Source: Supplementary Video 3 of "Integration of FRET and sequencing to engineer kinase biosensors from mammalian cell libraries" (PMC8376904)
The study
The authors build and screen FRET biosensors for tyrosine kinases directly in mammalian cells. In their self-activating (saFRET) design, the kinase domain is fused to its own reporter, which carries ECFP, an SH2 domain, a substrate peptide and YPet.

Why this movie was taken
It tests the starting ZAP70 saFRET biosensor (substrate peptide from LAT Y191) in live HEK cells. Left panel, KA: biosensor with active ZAP70 kinase domain. Right panel, KD: the same biosensor with a kinase-dead domain (K369A). TAK-659 (25 µM), a ZAP70 inhibitor, is added during filming; a label in the frames marks the treatment. Colour shows the ECFP/FRET emission ratio, not brightness of one protein: hot colours are high and cold colours low (bar 0.1 to 0.35). The sensor is designed so that phosphorylation of its substrate raises the ratio. Widefield fluorescence; printed clock in minutes, 0.0 to 28.5 min. Scale bars 10 µm.

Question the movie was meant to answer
How does the ratio in each panel compare before and after TAK-659, and does it depend on an active kinase domain?

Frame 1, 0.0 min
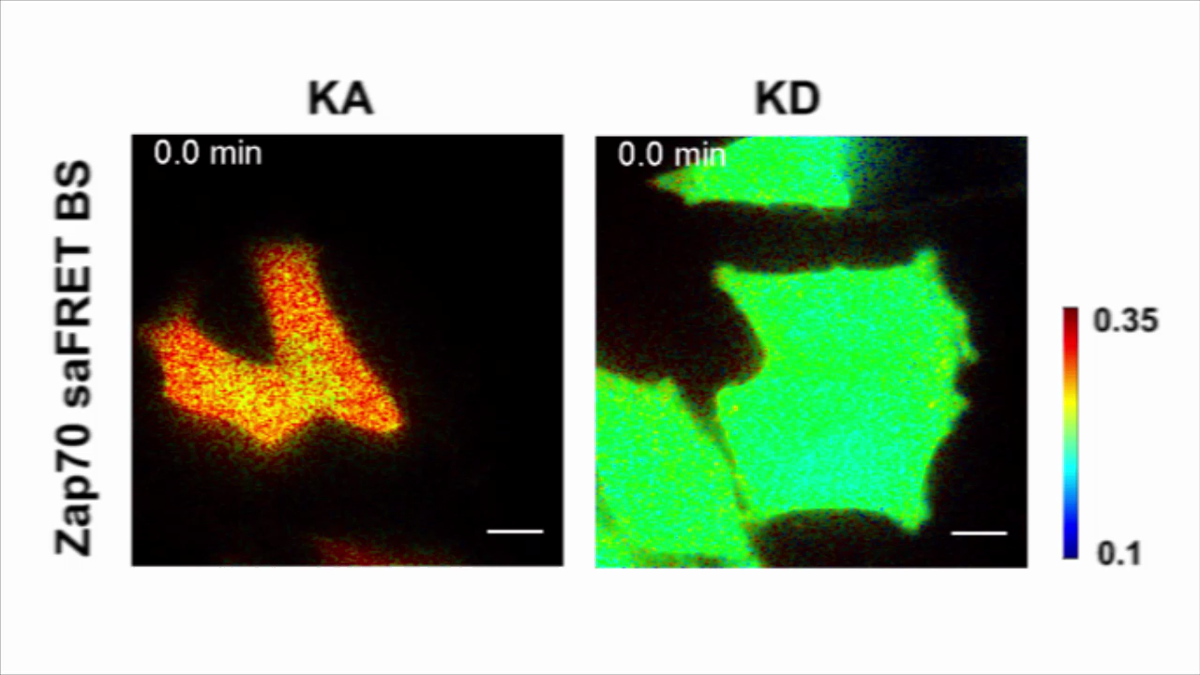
Each HEK cell expresses a single-chain reporter in which a ZAP70 kinase domain is tethered to its own substrate, the LAT Y191 peptide. In T cells, ZAP70 is held autoinhibited until it docks on phosphorylated receptor ITAMs and Lck activates it; the isolated kinase domain probably escapes much of that control. When the kinase phosphorylates the peptide, the SH2 domain should bind it, and the resulting change in shape separates ECFP from YPet, so FRET falls and the ECFP/FRET ratio rises. Cellular phosphatases oppose this, so the ratio should report a balance between the two. K369A removes the lysine that helps position ATP, leaving a reporter that cannot phosphorylate itself.

Before any drug label appears, the two versions already sit apart. The KA cell holds a high ratio, roughly 0.27–0.31 with a median of 0.28, throughout its body and arms, consistent with a largely phosphorylated sensor without any stimulus. Its pixel-to-pixel speckle is probably noise from weak signal rather than local signalling. The KD cells sit near 0.21–0.22, nearly uniform, as expected for unphosphorylated sensor. The left KD cell reads only about 0.006 above the lower part of the large mass beside it, a tenth of the KA–KD difference.

TAK-659 will test whether the KA state needs continuing catalysis: if it does, phosphatases should pull KA toward the KD level, while KD should barely respond.

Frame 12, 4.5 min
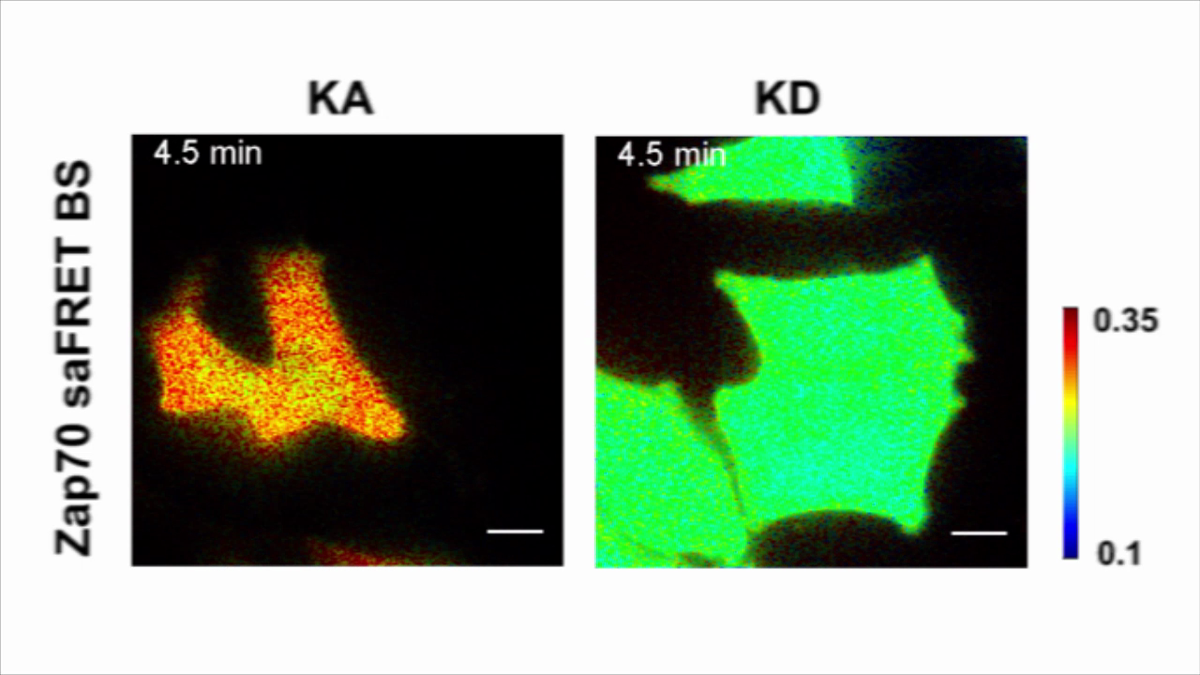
Both sensors are holding a steady baseline: over 4.5 min, with no TAK-659 label yet, the KA cell stays near 0.27–0.31 and the KD cells near 0.20–0.23. A flat KA ratio means the sensor's phosphorylated fraction is not measurably changing. Either kinase and phosphatases are balanced, with each peptide repeatedly phosphorylated and dephosphorylated, or phosphates persist with little turnover. These frames cannot separate the two; blocking the kinase can.

The flat traces also show that bleaching and focus drift are not shifting the ratio noticeably, so a later fall in KA could not easily be blamed on them.

The cells are still remodelling slightly. The KA cell's side arm now shows a clearer thin upward extension, and the KD cell's margins shift a little, with a somewhat wider gap to its neighbour. This is probably ordinary cortical and adhesion activity, and the ratio does not follow it, so the readout is not simply tracking cell shape.

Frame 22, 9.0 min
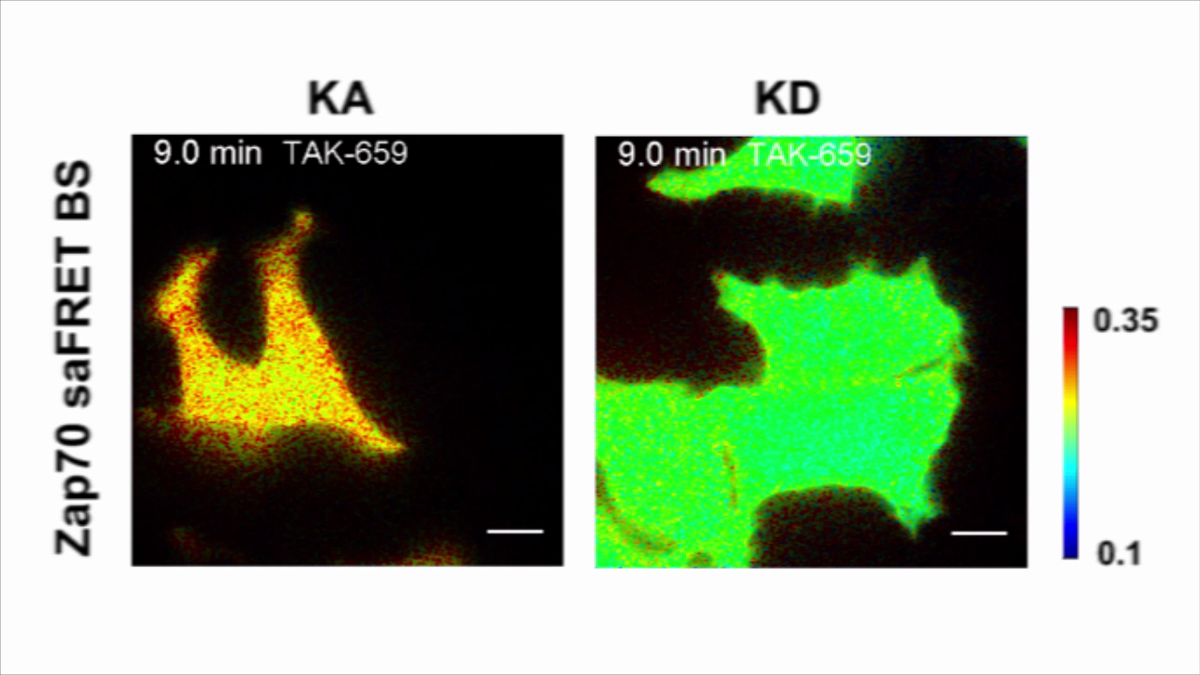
The KA sensor is now losing phosphate, showing that its high ratio needs continuing ZAP70 catalysis. With TAK-659 labelled from 6.0 min, the KA ratio has barely moved at first (0.277), then slips to 0.272 at 7.5 min and about 0.265 by 9.0 min. The bright body falls most, by about 0.02, and the dimmer arms by about 0.01. TAK-659 probably occupies the kinase's ATP pocket, leaving endogenous phosphatases to strip the LAT peptide whenever the SH2 domain releases it. This favours the earlier turnover option over long-lived phosphates.

The KD cells go the other way: all of them step up by about 0.005 at 7.5 min and hold near 0.22. That common step coincides with sharper edges and newly visible seams, so it probably comes from medium addition or refocusing; it cannot explain a fall in KA.

Both sets of cells change shape. The KA cell draws in, losing about a tenth of its footprint as its arms narrow and a thin process extends, while KD margins become scalloped and the gap between the left and lower KD cells narrows to a seam. Because KD cells change too, sensor dephosphorylation is unlikely to be the cause; medium addition, off-target inhibition or ordinary motility are possible. The seam now crossing the large KD "cell" suggests it may be two abutting cells.

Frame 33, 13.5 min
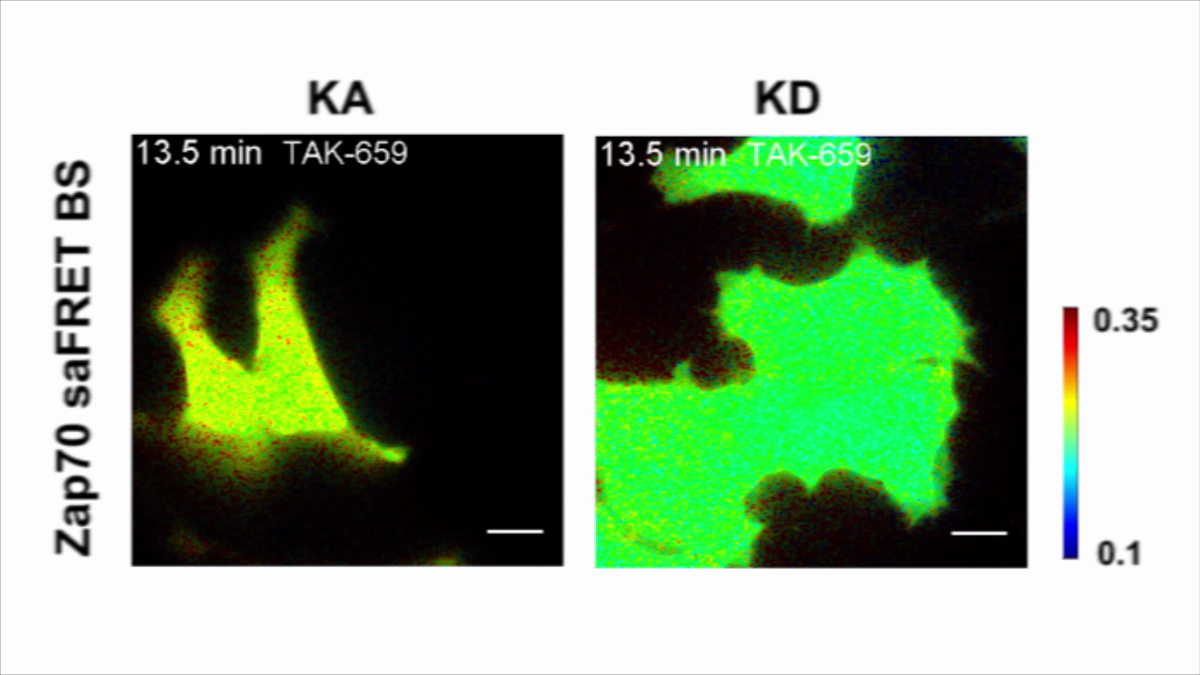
The KA sensor is still being dephosphorylated, as expected if phosphatases now outpace the inhibited ZAP70. Its ratio slides evenly from about 0.265 at 9.0 min to 0.255 at 12.0 min, roughly 0.004 per minute, then drops abruptly to 0.24 at 13.5 min. I trust the slide more than the last step: at 13.5 min the KA speckle halves and the dim haze around the cell fades, while the KD panel does not change, so part of that drop may come from how this time point was imaged. KA has not converged with KD, so some sensor is probably still phosphorylated. The minutes-long decline could reflect drug entry, phosphatase rate or SH2 binding that shields the phosphotyrosine; the ratio alone cannot separate these.

The KD sensor stays near 0.22, so the drop still depends on an active kinase domain. KD cell edges nevertheless draw into deeper rounded bays between retained points, probably from cortical tension between adhesions or unlabelled neighbours pressing in, while the topmost KD cell extends a lobe toward the upper cell of the pair. The seams noted earlier largely fade, so they may be closing gaps between cells or a focus effect; they do not settle how many cells are present.

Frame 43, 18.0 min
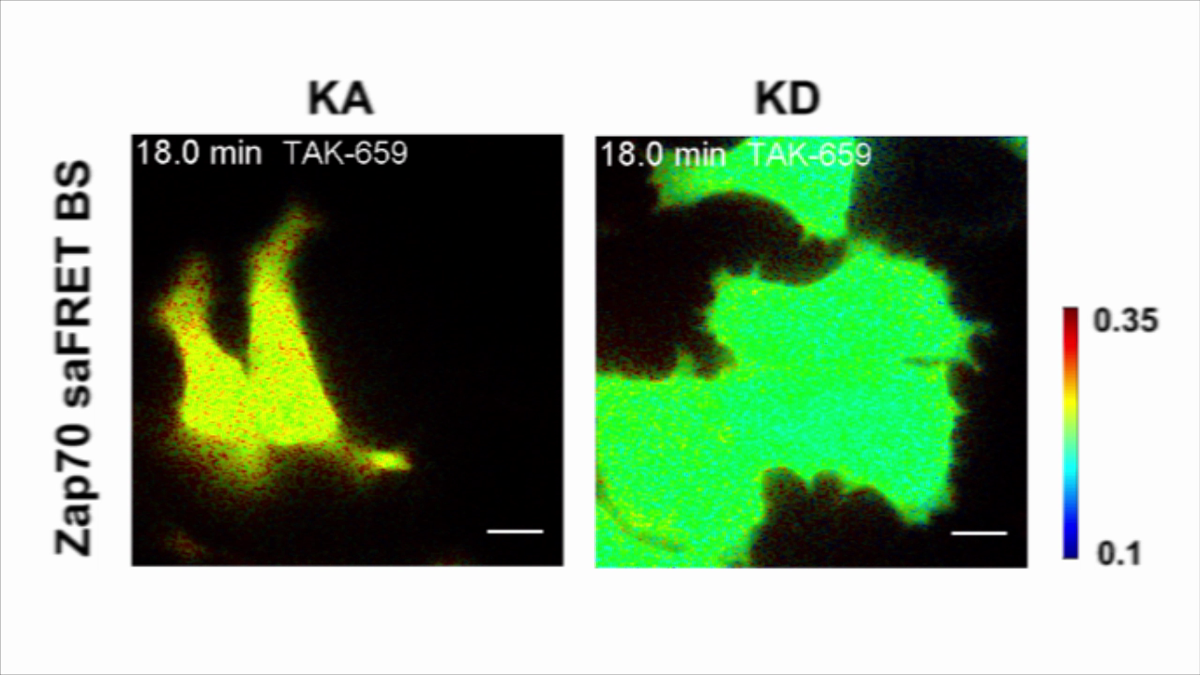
The KA sensor's loss of phosphate has slowed to near a standstill. Its ratio reads 0.248 at 15.0 min and 0.245 at 18.0 min, against 0.255 at 12.0 min. The lower 0.24 at 13.5 min was a single time point: the speckle and the dim haze return with the higher ratio, so the apparent rise to 15.0 min is probably an imaging change and not recovering kinase activity. The slowing weakens my earlier picture of phosphatases working largely unopposed. Some residual kinase activity may now nearly balance them, or SH2-bound phosphotyrosine may be shielded. The KA and KD sensors could also differ slightly in baseline.

The KD sensor stays near 0.22, again with no comparable drug response.

The KA cell draws in its lower flank, leaving the foot attached by a thinner, fainter neck, probably as contraction pulls against a remaining adhesion. KD cells instead spread: they refill more than half of the left-hand bay, extend fine edge spikes and together cover about a tenth more area than at 9.0 min, so membrane protrusion continues under TAK-659. The KD ratio does not follow this spreading.

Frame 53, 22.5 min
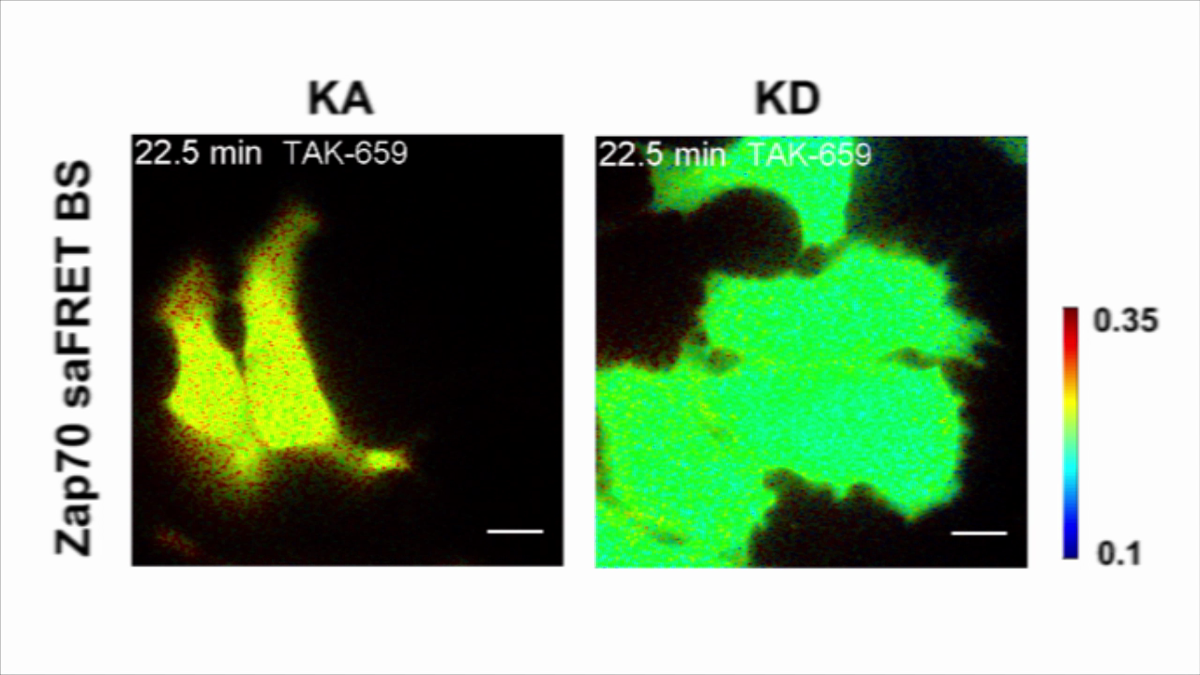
The KA sensor remains near its new, lower level, about 0.245, from 18.0 to 22.5 min, with neither clear further dephosphorylation nor recovery. With TAK-659 present for about 16 min, slow drug entry becomes a less likely reason for the incomplete fall. Residual catalysis, SH2-protected phosphotyrosine or a baseline offset between the constructs remain possible. KD stays near 0.22, so the sustained response still depends on an active kinase domain.

The cells keep moving while the ratios hold. The two KA lobes draw closer, and by 22.5 min a thin seam runs down between them, so what I called one KA cell with arms is probably two abutting cells, both of which responded to the drug. In KD, the two ends of the boundary between the upper and lower lobes behave differently. At the free right-hand edge the narrow slit widens into a cleft, by local junction or edge retraction, which strengthens the case for two cells there. At the other end the old bay is closing: membrane from the left cell reaches across its mouth and leaves its inner tip as a small enclosed pocket. A faint spot also opens on the border between the left and lower-right KD cells from 19.5 min, a first sign that this contact is loosening.

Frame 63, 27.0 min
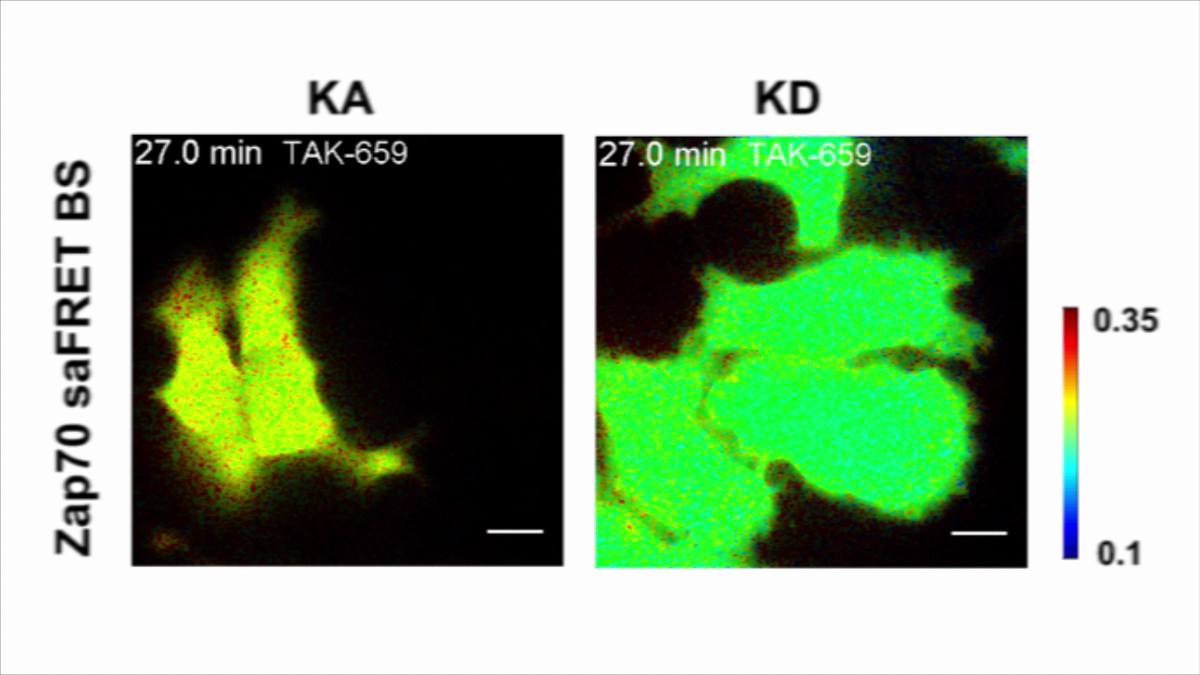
The KA sensor holds its drug-induced level, about 0.24 after roughly 21 min of labelled TAK-659, while KD remains near 0.22. The remaining gap is therefore nearly stable, and its cause is still unresolved between residual catalysis, protected phosphotyrosine and a construct offset.

The KD cells are partly separating. The spot that opened between the left and lower-right cells becomes a cleft by 24.0 min, then lengthens along their border almost to the notch below, as the lower-right cell smooths its scalloped margin and becomes rounder. These two cells were already separated by a thin gap before treatment, so this is a contact that closed after drug addition and is now coming apart again. Cortical tension pulling against weakening cell–cell contacts would explain the cleft and the rounding, though a focus shift could sharpen the seam. A rounded dark body, present since about 19.5 min between the topmost and upper KD cells, now has a nearly circular outline; it is probably an unlabelled neighbour.

The two KA lobes are instead joining: a thin bridge of cytoplasm spans the top of their gap by 24.0 min, and the gap below it narrows. The right KA lobe bulges at its base below a faint crossing seam, perhaps a fold or an overlapping cell. The ratio does not follow these shape changes.

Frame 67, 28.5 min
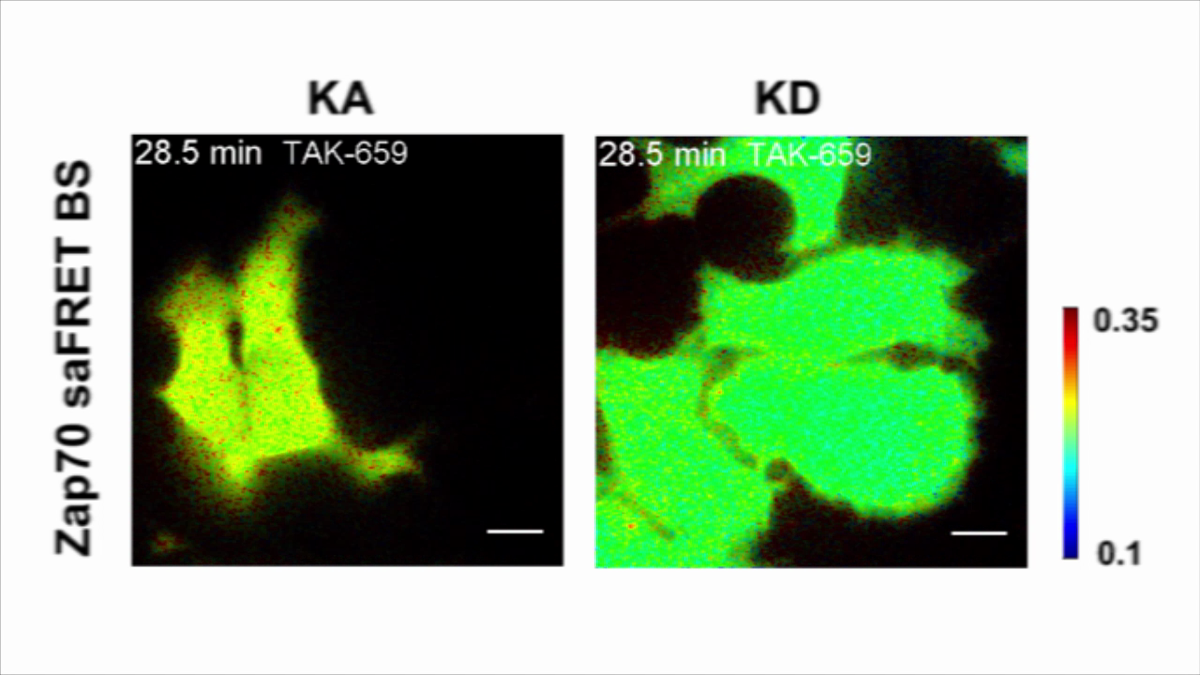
The KA sensor ends near its lower level, about 0.24, some 22 min after TAK-659 was labelled, while KD remains near 0.22. Across the movie, the KA median starts at 0.28, falls within minutes of treatment and then creeps down by less than 0.01 after 15.0 min; KD shows no comparable response. The high ratio, and its loss under drug, therefore depend on an active kinase domain, with phosphatases probably removing phosphate once catalysis is blocked. About 70% of the initial KA–KD difference is gone. The rest could still be residual catalysis, protected phosphotyrosine or a construct offset. Residual catalysis is plausible because TAK-659 is mainly a SYK inhibitor, with a reported IC50 of 87 nM for ZAP-70 against 3.2 nM for SYK, and it left TCR signalling intact in Jurkat cells (PMC5352193). A higher dose or a phospho-dead substrate would help separate these. With one small field per construct and no vehicle control, cell-to-cell variation remains untested.

The contact between the KA lobes, begun as a thin bridge, has broadened and leaves a closed slit below it, probably as their edges spread. The faint crossing seam in the right lobe persists. In KD, the cleft between the left and lower-right cells widens a little more, while the cells still touch at its lower end.

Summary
The saFRET sensor carries its own ZAP70 kinase domain, so in HEK cells it can phosphorylate its LAT Y191 peptide without T-cell receptor input. SH2 binding to the phosphopeptide should then separate ECFP from YPet and raise the ratio, while endogenous phosphatases probably oppose this. From 0.0 to 4.5 min, the KA cells hold a median near 0.28 and the KD cells near 0.22. TAK-659 is labelled from 6.0 min. KA falls to 0.272 at 7.5 min, about 0.265 at 9.0 min and 0.255 at 12.0 min, reads 0.248 at 15.0 min, then creeps down to 0.24 by 28.5 min. A lower reading at 13.5 min is a single time point, probably an imaging change. KD steps up by only 0.005 at 7.5 min. The high KA state therefore needs continuing catalysis, probably because phosphates turn over within minutes. The cells draw in after drug addition, then spread again: two abutting KA lobes, probably separate cells, join by a bridge from 24.0 min above a closing slit, while KD margins scallop, a bay between KD cells refills, and a border that had closed reopens between the left and lower-right cells. The ratios do not follow these shape changes.

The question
Before TAK-659, KA reads clearly higher than KD (0.28 against 0.22). After it, KA drops within minutes and loses about 70% of that difference by 28.5 min, while KD shows no comparable response. The fall is also present when regions of equal brightness are compared, so it is not simply a result of the KA cells becoming brighter as they contract. The movie clearly shows, in these cells, that both the high ratio and its drug-sensitive part depend on an active kinase domain. It answers only partly whether all of the KA signal is catalytic, because KA never reaches the KD level. The values are read from the colour scale, each construct has one small field, and there is no vehicle control, so effect size, variation between cells and drug specificity remain open.

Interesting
First, KA nearly stops falling while still about 0.02 above KD. Residual catalysis is plausible: TAK-659 is mainly a SYK inhibitor, with a reported IC50 of 87 nM for ZAP-70 against 3.2 nM for SYK, and it did not block TCR signalling in Jurkat cells (PMC5352193). The paper's Video 7 also uses 10 µM TAK-659 as a negative control. However, in its Fyn movie, KA also stops above KD after a different inhibitor (about 0.25 against 0.21), which fits a cause shared by the design, such as SH2-protected phosphotyrosine or a construct offset. I am confident of the incomplete fall, not its cause. A TAK-659 dose series, a Y191F sensor and an SH2 mutant would separate these.

Second, KD cells scallop and partly separate after TAK-659, so sensor catalysis is not needed for it. A drug cause is weakly supported: KD cells also change shape in the Fyn movie under PP1, and in Video 7 a cell rounds up before any inhibitor label. Off-target inhibition, medium addition, or normal motility and crowding could contribute. Vehicle controls and imaging of actin and cadherin in untransfected cells would test it.

Third, the lower-right KD cell reads about 0.006 lower than its left neighbour from the start, before any drug, and the difference stays similar throughout. TAK-659 therefore does not create it. Endogenous kinases might phosphorylate some KD sensor, but expression or background is likelier. My confidence in a biological cause is low; Y191F sensors, intensity matching and phosphatase inhibition would help.

